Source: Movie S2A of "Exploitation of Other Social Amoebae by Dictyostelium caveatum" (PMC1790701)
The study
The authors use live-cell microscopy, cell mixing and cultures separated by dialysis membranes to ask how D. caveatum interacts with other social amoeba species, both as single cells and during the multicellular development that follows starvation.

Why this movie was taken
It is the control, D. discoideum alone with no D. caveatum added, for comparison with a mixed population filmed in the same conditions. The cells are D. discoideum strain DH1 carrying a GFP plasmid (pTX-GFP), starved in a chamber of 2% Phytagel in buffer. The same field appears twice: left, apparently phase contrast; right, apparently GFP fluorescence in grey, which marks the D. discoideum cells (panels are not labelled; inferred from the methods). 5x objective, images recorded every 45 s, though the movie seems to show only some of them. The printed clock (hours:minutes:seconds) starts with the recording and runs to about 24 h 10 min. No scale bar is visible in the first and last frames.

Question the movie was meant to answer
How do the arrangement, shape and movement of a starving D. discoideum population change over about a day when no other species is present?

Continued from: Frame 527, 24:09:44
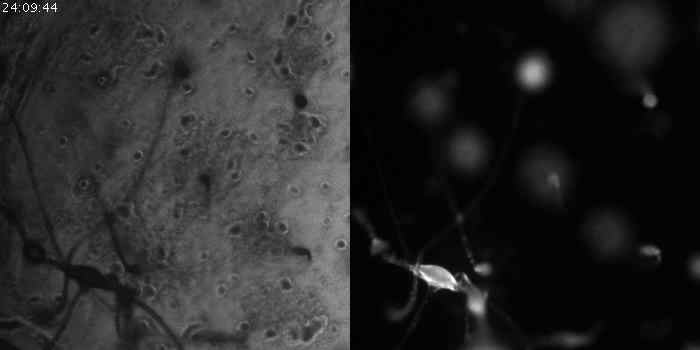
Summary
Starved *D. discoideum* amoebae build a multicellular body. In this species, cAMP relay is known to draw cells together, tips lead the aggregates, and prestalk cells die to form stalks that lift prespore cells. Here the GFP-bearing lawn stayed nearly even for about 1.5 h, broke into loose gatherings by 03:02 and formed rounded mounds by about 04:50–05:48. Cells in most mounds circled as a group, slowly at first and in two mounds at 4–6° per minute from about 07:40, while the fused mound did not turn. The mounds tightened until about 08:51, probably as adhesion and chemotaxis stacked the cells; turning slowed as tips appeared, and by 10:52 most had extended into finger-like bodies. From about 11:40 to 14:40, slugs migrated, searched and probably reared. One large fused mound split into two slugs by 12:57, while two neighbouring mounds apparently merged under a new tip. Culmination began around 15:10, when a foot separated from one slug and a stalk then lengthened. Other bodies followed from about 16:16, and slugs of the left-margin cluster from about 18:50. By 24:09 rounded heads stood on anchored stalks, with some cells left unrecruited.

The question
The movie answers clearly for arrangement and shape, and partly for movement. Without another species, the population goes from dispersed lawn (00:00) to turning mounds (about 05:00–10:15), tipped, elongating mounds (10:52), slugs (13:38), coexisting slugs and young fruiting bodies (17:31) and standing fruiting bodies (24:09). Movement shifts from gathering inward, to circling, to slug migration and swaying, to rising on stalks, then near rest. In the companion movie with *D. caveatum* mixed in, the mounds that could be followed neither turned nor formed tips for many hours while their GFP faded, so turning and tip formation are the steps to compare. Single-cell paths and cAMP waves cannot be followed, and rising is mostly inferred from blur and dimming. This is one field, with bodies entering and leaving, so typical timing and spore maturity need replicates.

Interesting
*Mounds turn, each its own way.* Neighbouring mounds circled in opposite senses and slowed as tips emerged. Handedness is probably set locally, perhaps by how streams enter. Turning in other mounds accompanies prestalk cells moving to the centre (PMC9623536). The turning is certain, its role here a guess; sparse labelling with a prestalk reporter could test it.

*Splitting beside fusion.* The fused mound formed rival leaders and split (10:52–12:57), whereas the upper-right pair became one slug behind a new side tip (12:05–13:22). Tip dominance may have a limited range. The split is certain; the fusion is very likely. Two-colour mixing, cAMP reporters and tip removal could test this.

*Sister slugs, different timing.* The smaller sister barely travelled and culminated from 15:10, while the larger migrated mostly out of view. Size, cell-type balance or local ammonia may set the switch. The difference is clear but the cause is a guess; cutting slugs to chosen sizes, with prestalk reporters and controlled ammonia, could test it.

*Cells that stay behind.* Rounded cells between aggregates persist to 24:09 with little visible GFP, and the fringes still change outline. In other work up to 15% of starved cells stay single, remain live and regrow sooner when food returns (PMC4184345). Persistence is fairly certain, viability here unknown. Viability dyes, refeeding and brighter exposures could decide.

